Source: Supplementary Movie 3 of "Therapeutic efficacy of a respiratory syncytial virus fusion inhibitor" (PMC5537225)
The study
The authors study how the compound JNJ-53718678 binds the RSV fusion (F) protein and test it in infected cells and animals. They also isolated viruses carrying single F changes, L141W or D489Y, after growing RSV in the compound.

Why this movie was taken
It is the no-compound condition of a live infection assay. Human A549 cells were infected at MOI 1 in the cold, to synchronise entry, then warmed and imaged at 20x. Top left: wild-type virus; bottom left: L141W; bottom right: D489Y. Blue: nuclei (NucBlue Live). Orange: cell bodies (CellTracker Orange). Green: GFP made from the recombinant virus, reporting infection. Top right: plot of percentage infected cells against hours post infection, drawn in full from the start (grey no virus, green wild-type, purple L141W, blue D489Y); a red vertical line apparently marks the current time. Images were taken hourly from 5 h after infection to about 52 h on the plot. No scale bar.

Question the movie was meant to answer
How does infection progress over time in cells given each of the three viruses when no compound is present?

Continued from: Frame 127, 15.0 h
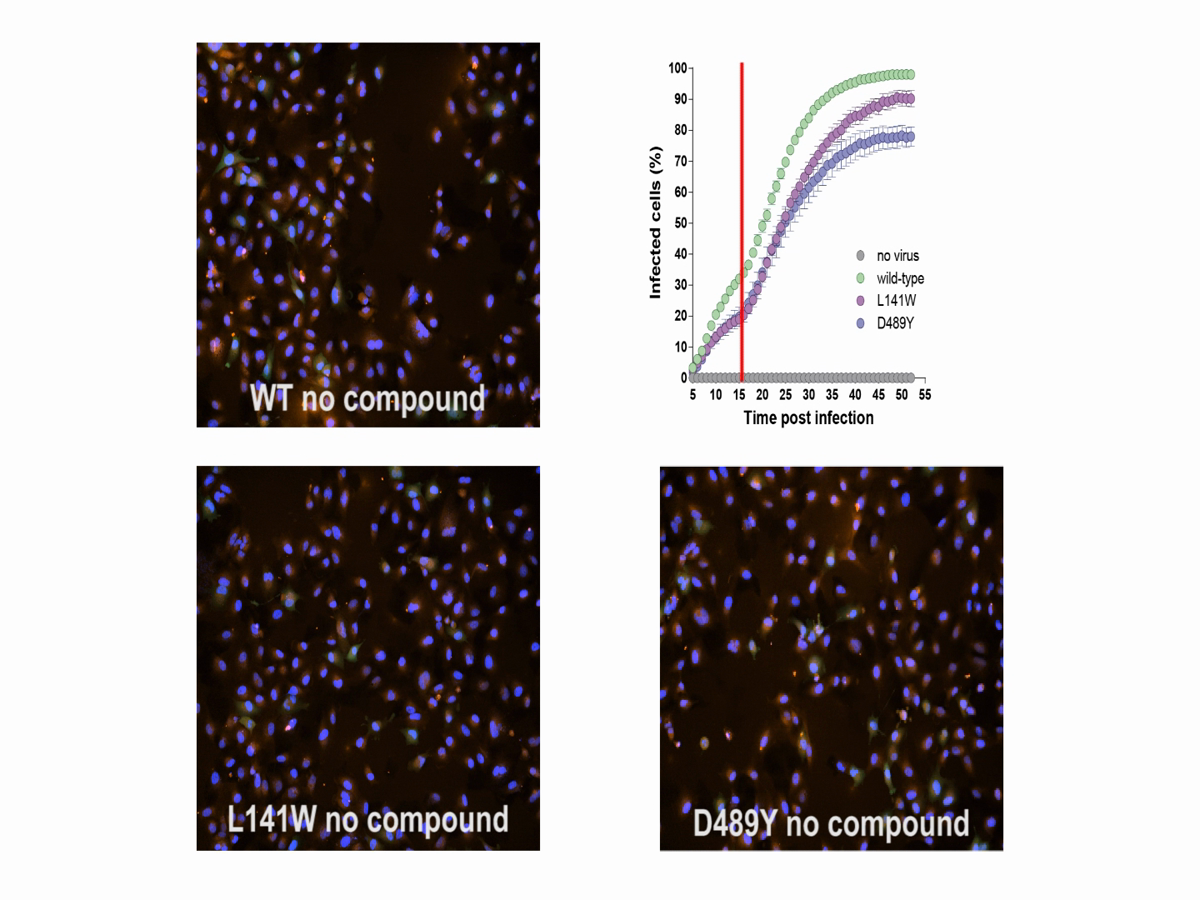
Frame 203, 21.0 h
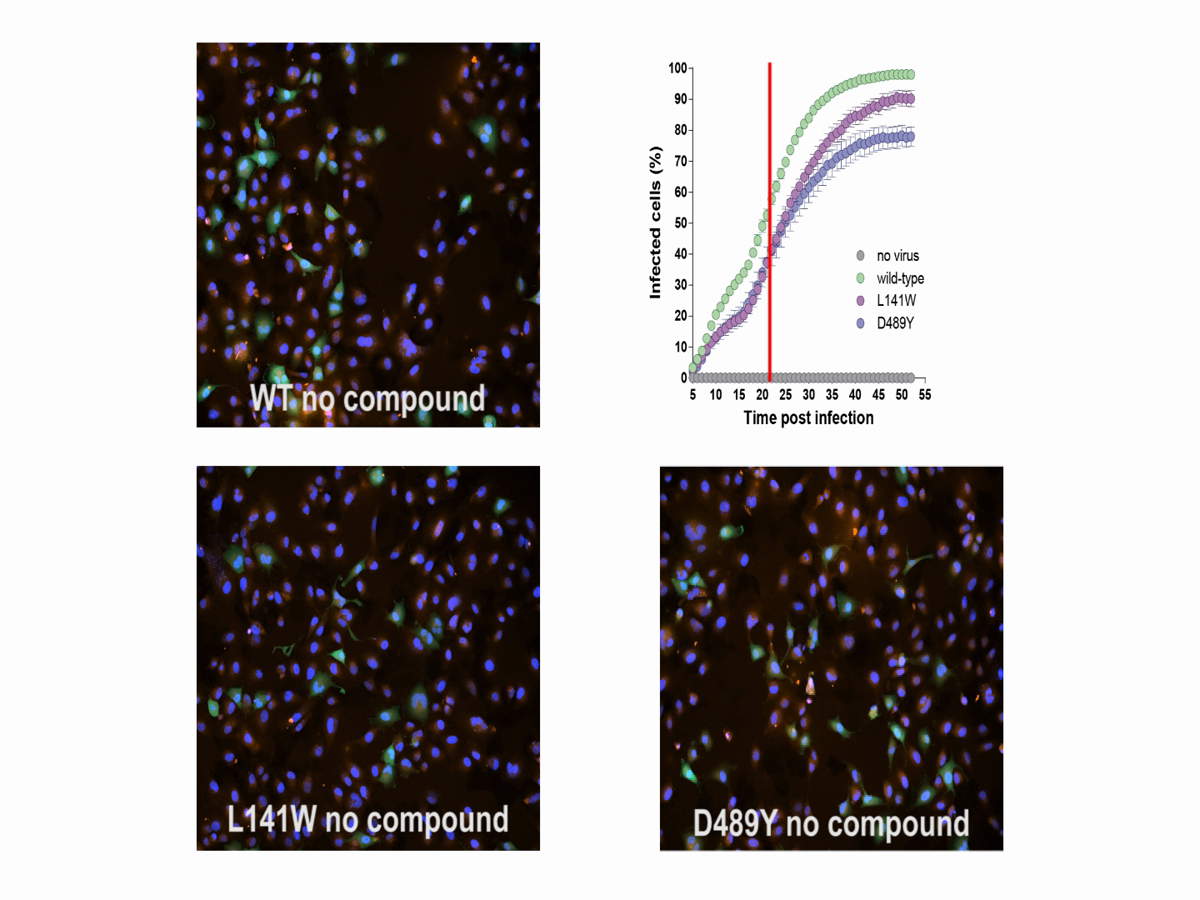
Infection has entered a faster phase, probably as the first-infected A549 cells release progeny that start a second round. GFP strengthens steadily in cells already positive and emerges in formerly dark ones in all three wells. On the plot the slopes turn up from about 16 to 17 h, and by the marker, near 21 to 22 h, wild-type is at about 55% and both mutants near 40%. Delayed reporter build-up from the inoculum could contribute.

The mutants gain about as many percentage points as wild-type here and roughly double their infected share, so much of wild-type's lead was set earlier. L141W and D489Y still overlap.

Most GFP-filled cells remain individually outlined, some with long processes, and isolated cells turn positive too, which suits spread by released virus. Contact spread is also possible: in A549 cells RSV-induced filopodia carry virus to neighbours (PMC5142808). The first likely fusion is in the D489Y well, where two groups of about three nuclei each, separate at 18 h, meet at about 19 to 20 h and by 21 h form one tight rosette. GFP there is barely detectable, so infection of this body is inferred, not seen. Visible positives still look fewer than the plot's count. One D489Y-well cell has become compact and bright with CellTracker, perhaps dying, but cannot be tied to virus.

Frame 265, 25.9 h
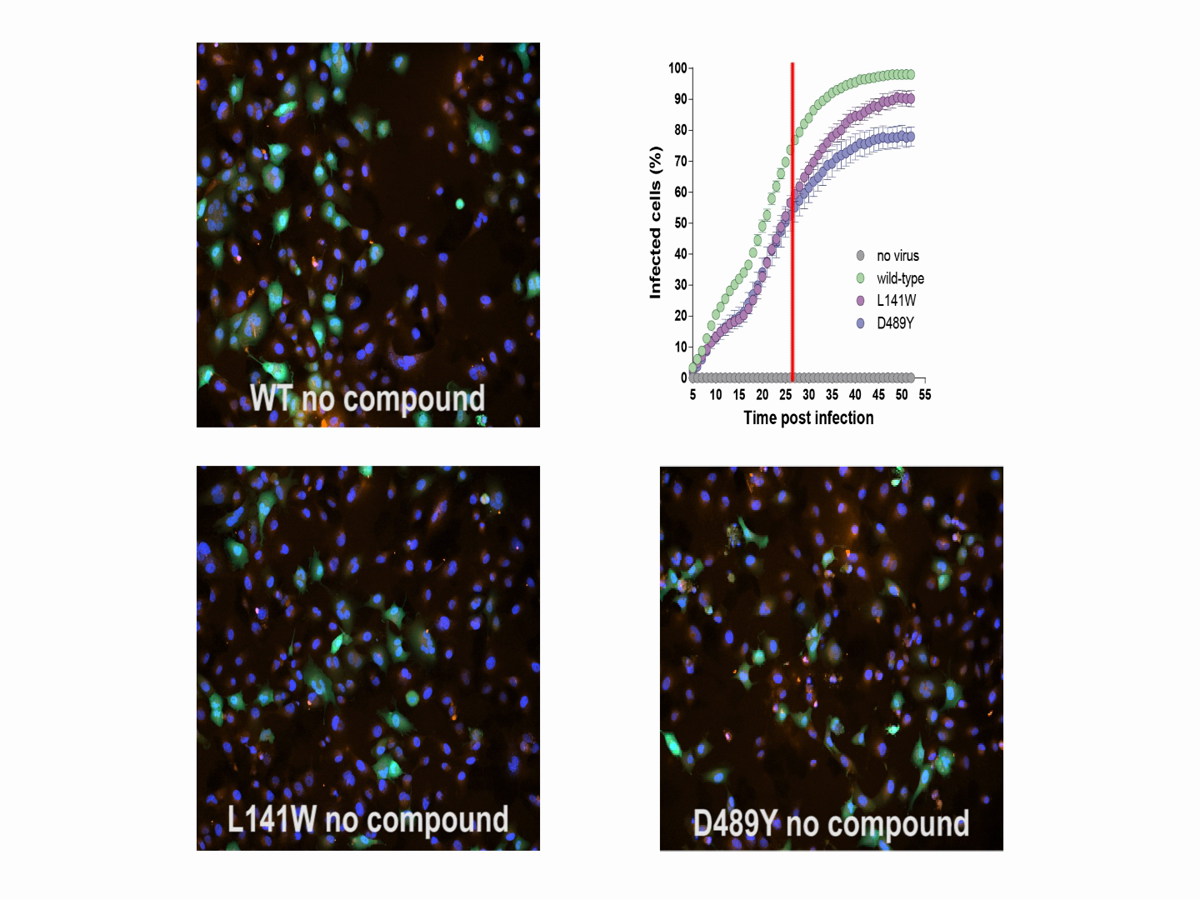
Second-round infection is now spreading, and fused cells are both forming and failing. In the D489Y well, the nuclear rosette gathers roughly eight to nine nuclei in one broad, thin cytoplasm with faint GFP by 24 h, then is gone an hour later, leaving ragged fragments beside a neighbour. Its assembly from separate groups fits a virus-made syncytium, and its loss within one hourly exposure suggests the whole shared cell let go at once. GFP brightens and appears in more dark cells in all three wells. In the crowded part of the wild-type well, some broad GFP-filled bodies now contain several grouped nuclei, and L141W has smaller groups. These look like early syncytia, though overlapping cells are not excluded and most positives remain single.

One spindle-shaped, GFP-positive wild-type cell in the gap rounds up between 23 and 24 h, then stays round and compact to 26 h. A slow mitosis or a cell losing its attachment would both look like this. The compact D489Y-well cell has broken into small remnants, supporting the earlier suspicion that it was dying, with cause unknown.

At the plot's marker, between 26 and 27 h, wild-type is near 75%, L141W near 58% and D489Y near 54%. D489Y is only beginning to fall behind, too slightly to see in the cells.

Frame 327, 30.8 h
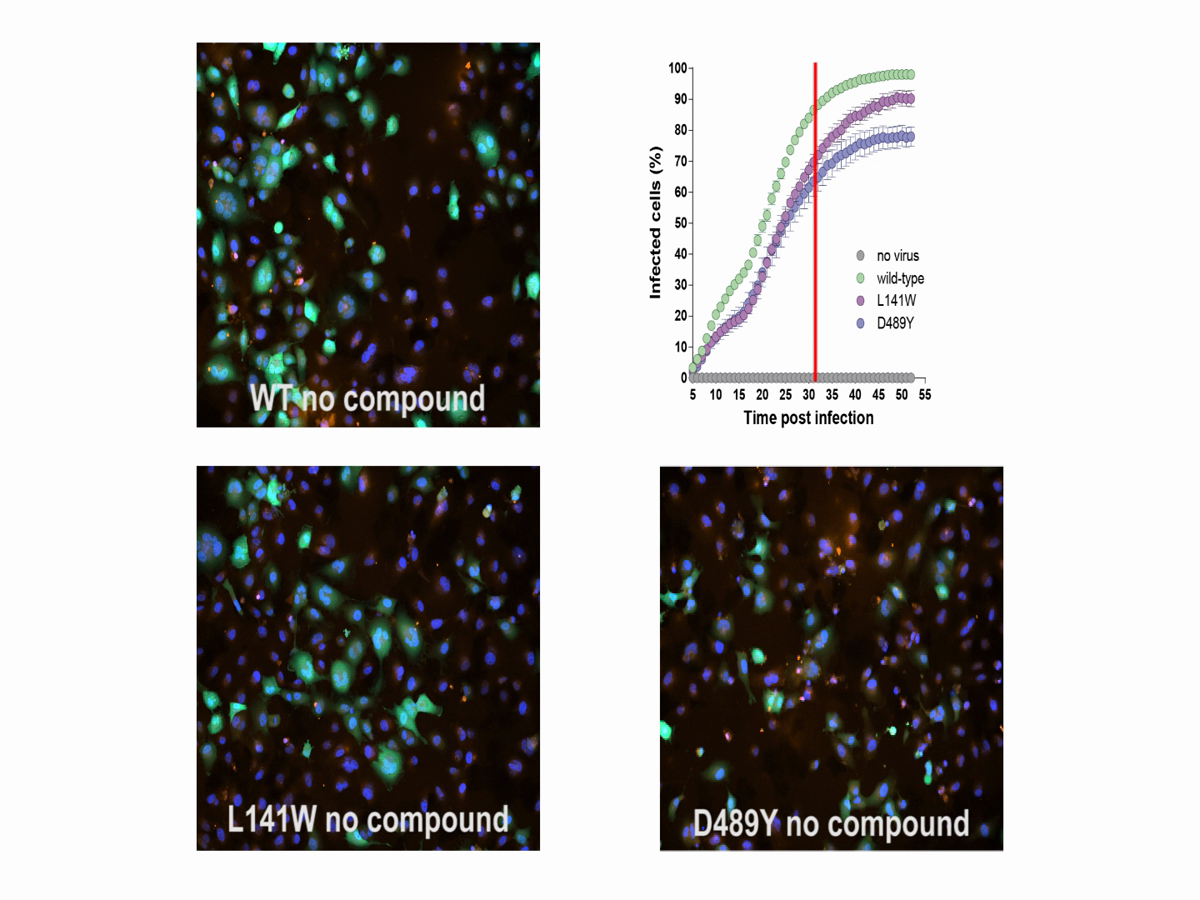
D489Y is losing brightly infected cells about as fast as it makes them, while wild-type and L141W build up. From 26 to 31 h total GFP roughly doubles in the wild-type and L141W fields but levels off in the D489Y field. There, a large GFP-filled cell is broken into fragments between 28 and 29 h, several neighbours shrink or turn ragged, and a bright edge cell dwindles. The cells still positive are mostly dim. By the plot's marker, near 31 to 32 h, wild-type has reached about 87%, L141W 70% and D489Y 64%. Of the cells still uninfected five hours ago, wild-type has converted about half, L141W nearly a third and D489Y about a fifth. Wild-type is therefore slowing mainly because few targets remain, while D489Y slows with many left. Early death of its infected cells, fewer progeny or an F less able to support spread could each contribute.

Infected wild-type cells can still divide. The rounded cell in the gap becomes two bodies at 27 h, which spread side by side from 28 h, so its roughly three hours of rounding were mitosis, not death. Another GFP-filled wild-type cell rounds up at 29 h and is still round.

Broad GFP-filled wild-type bodies with clustered nuclei persist and look more like syncytia; some L141W cells have also enlarged, with fusion unproven. Many cells in the sparse wild-type region still look dark, consistent with local spread or dim reporter. Fresh fragments near the L141W edge suggest cell death, cause unknown.

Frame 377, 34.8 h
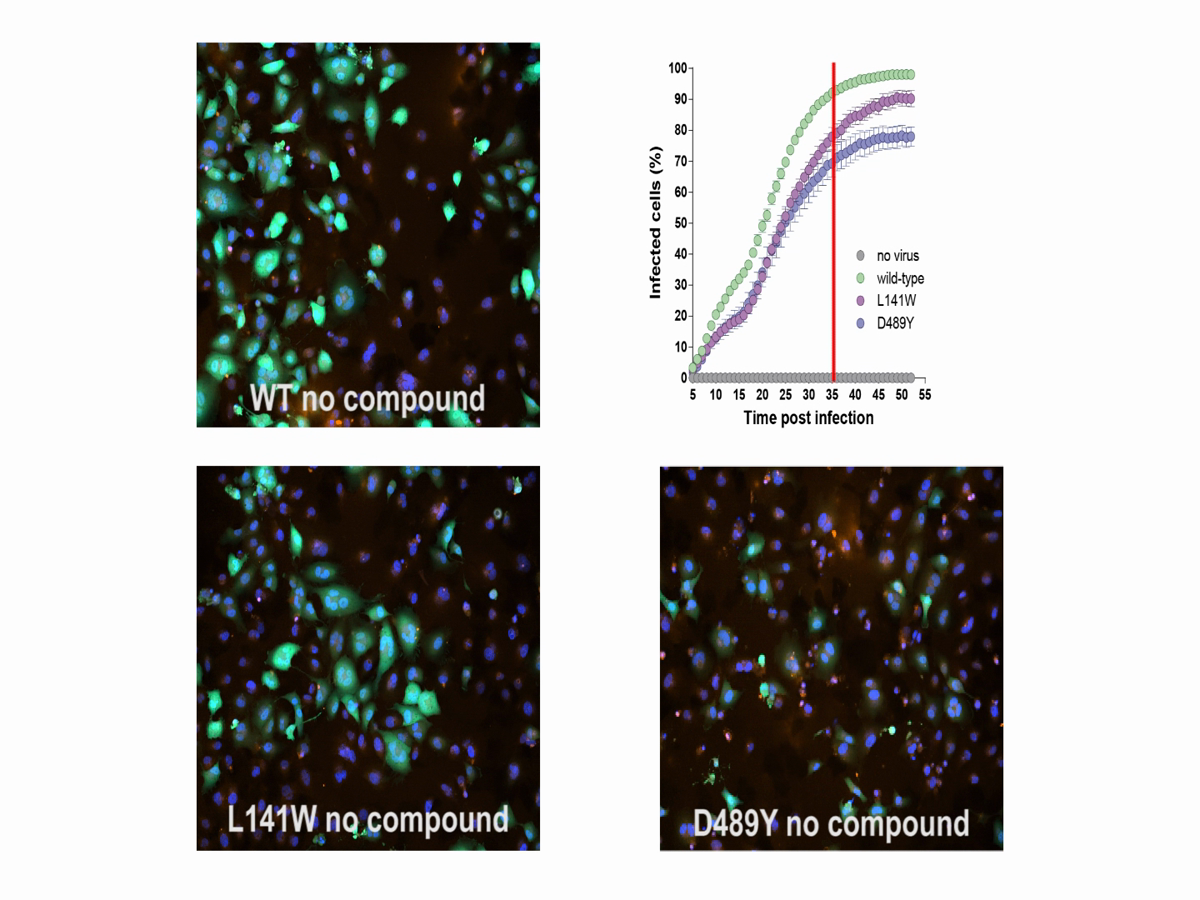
Wild-type is running out of easily reached cells, while both mutants still spread among many uninfected ones. By the plot's marker, just past 35 h, wild-type is near 92%, L141W 78% and D489Y 70%. Over this stretch L141W converts roughly a quarter of its remaining targets and D489Y about a sixth, so the handicap of D489Y in spread persists. The D489Y field's total GFP stays flat, as new dim positives are offset by losses: the bright edge cell is gone by 33 h and another GFP-filled cell is fragments at 34 h.

GFP strengthens in the crowded wild-type cells and the central L141W group, where broad, touching cells, some apparently multinucleate, suggest local spread with possible fusion. D489Y cells mostly stay dimmer, and some of them also hold two to four grouped nuclei, so limited fusion is possible there too.

Infection does not rule out division. The two wild-type daughters in the gap draw apart at about 32 to 33 h, and the second rounded GFP-filled cell becomes two touching bodies at 33 h, after about four hours of rounding. RSV's matrix protein can hold A549 cells in G1 (PMC3360651), so these cells had probably passed that point; whether virus prolonged the rounding is unknown. Others pay for the load: a broad GFP-filled wild-type body with two nuclei near the field edge gives way to a small, ragged, intense one at about 34 h, as if collapsing.

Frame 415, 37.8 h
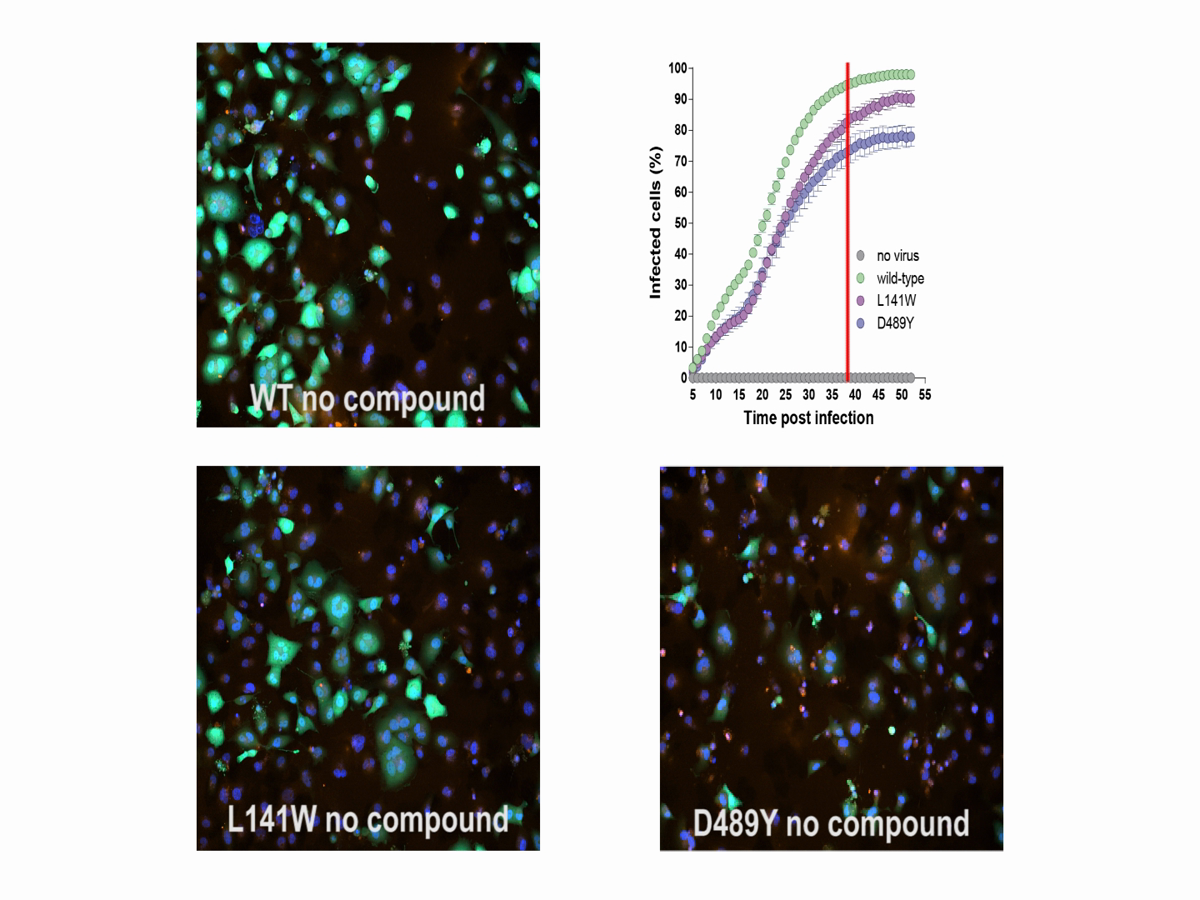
Virus-made fusion now looks convincing in both mutant wells. Near the lower edge of the crowded L141W group, a bright spindle cell and its dimmer neighbours lose their separate outlines between 35 and 36 h, and a broad, dim body with four or five nuclei takes their place. It arches over a brighter multinucleate body, and together they hold roughly ten nuclei by 37.8 h, though whether they share one cytoplasm is unclear. The bright cell's GFP was probably diluted through the merged, flatter cytoplasm.

D489Y F also merges cells. Near the upper edge of its well, separate dim cells with one or two nuclei each join from 36 h, and by 37.8 h two clusters of three or four nuclei lie in one thin, faintly GFP-filled sheet. Other work also finds that D489Y F makes many syncytia when expressed in cells (PMC11389407).

Wild-type keeps rosette-like multinucleate cells. In the crowded region, a compact cluster of strongly NucBlue-stained nuclei without GFP appears at about 35.8 h, where dim cells lay apart an hour earlier. These may have fused and then lost membrane integrity, leaking reporter, although their origin is not clear.

By the plot's marker, about 38 h, wild-type is near 95%, L141W 82% and D489Y 73%. D489Y converts only about a tenth of its remaining targets, L141W about a fifth.

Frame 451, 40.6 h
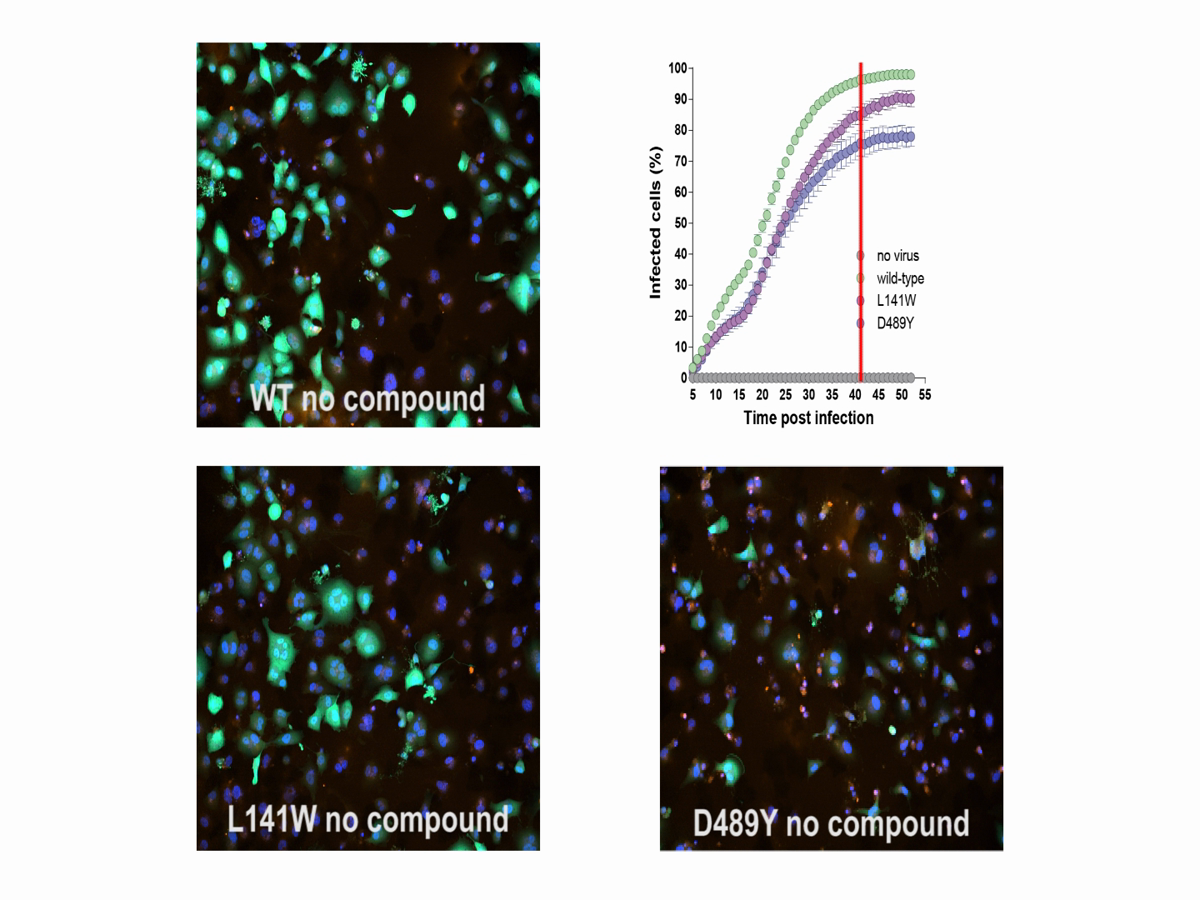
Infected cells are now collapsing, and the syncytia made by F look especially short-lived with all three viruses. The central wild-type rosette, intact until about 39.2 h, is replaced by 39.7 h by a small, ragged GFP-positive body, and a second rosette at the field edge also ends as fragments, so each contracted or broke up within about one hourly exposure. In L141W, the brighter lower body is a ragged fragment by 38.7 h, while the dim one above keeps its nuclei for another hour before little is left by 40.6 h; failing at different times, they were probably two abutting syncytia. In D489Y, the thin multinucleate sheet abandons its whole footprint in the first hour, and by 40 to 41 h all its nuclei are packed in one compact ball trailing strands like retraction fibres. That shared retraction confirms that D489Y had fused these cells. Fusion probably strains a shared membrane and cytoskeleton until the whole unit detaches or dies, though the mode of death cannot be told here.

Ragged GFP-positive bodies also appear elsewhere in the wild-type and L141W wells. A central L141W cell still holds a ring of nuclei.

By the marker, near 41 h, wild-type is about 96%, L141W 85% and D489Y 75%. The mutants are slowing with targets left; loss of infected cells may now hold down the counts as well as limiting spread.

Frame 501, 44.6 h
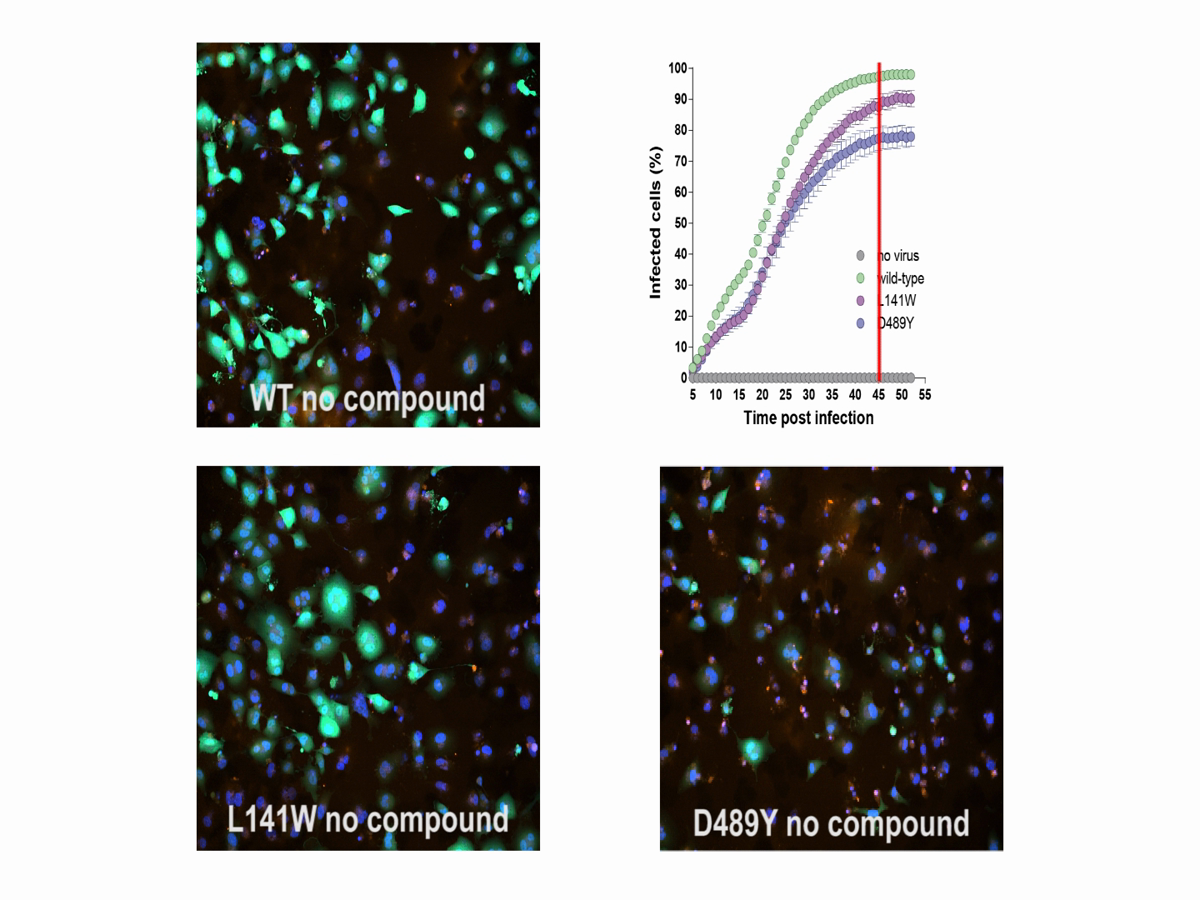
Loss of heavily infected cells now roughly cancels new reporter in the wild-type field, where total GFP has stopped rising. In the crowded region, a tall GFP-filled cell narrows from about 42 h, then becomes ragged fragments and thin strands by 43.9 to 44.6 h. A large edge cell, intact until about 43.4 h, is a small compact body by 43.9 h and fragments by 44.6 h, so collapse again takes about one to two hourly exposures.

Fusion continues in L141W. A bright body with a ring of nuclei touches a dimmer GFP-positive neighbour at 43 h; from 43.6 h the neighbour's nucleus lies alongside the ring in one broader, dim body. GFP in this region falls by only about 6% in all, although its brightest part shrinks by nearly a third, so reporter was spread through a larger cytoplasm rather than leaking out. The central cell with the nuclear ring contracts and brightens, probably rounding up before detaching. The compacted D489Y syncytium has lost its GFP, leaving only faint nuclear remnants, so contraction there ended in death or detachment.

By the marker, near 45 h, wild-type is about 97%, L141W 88% and D489Y 77%. D489Y is almost at plateau with roughly a quarter uninfected, so its limit is not target supply alone; poor spread or loss of infected cells probably contributes.

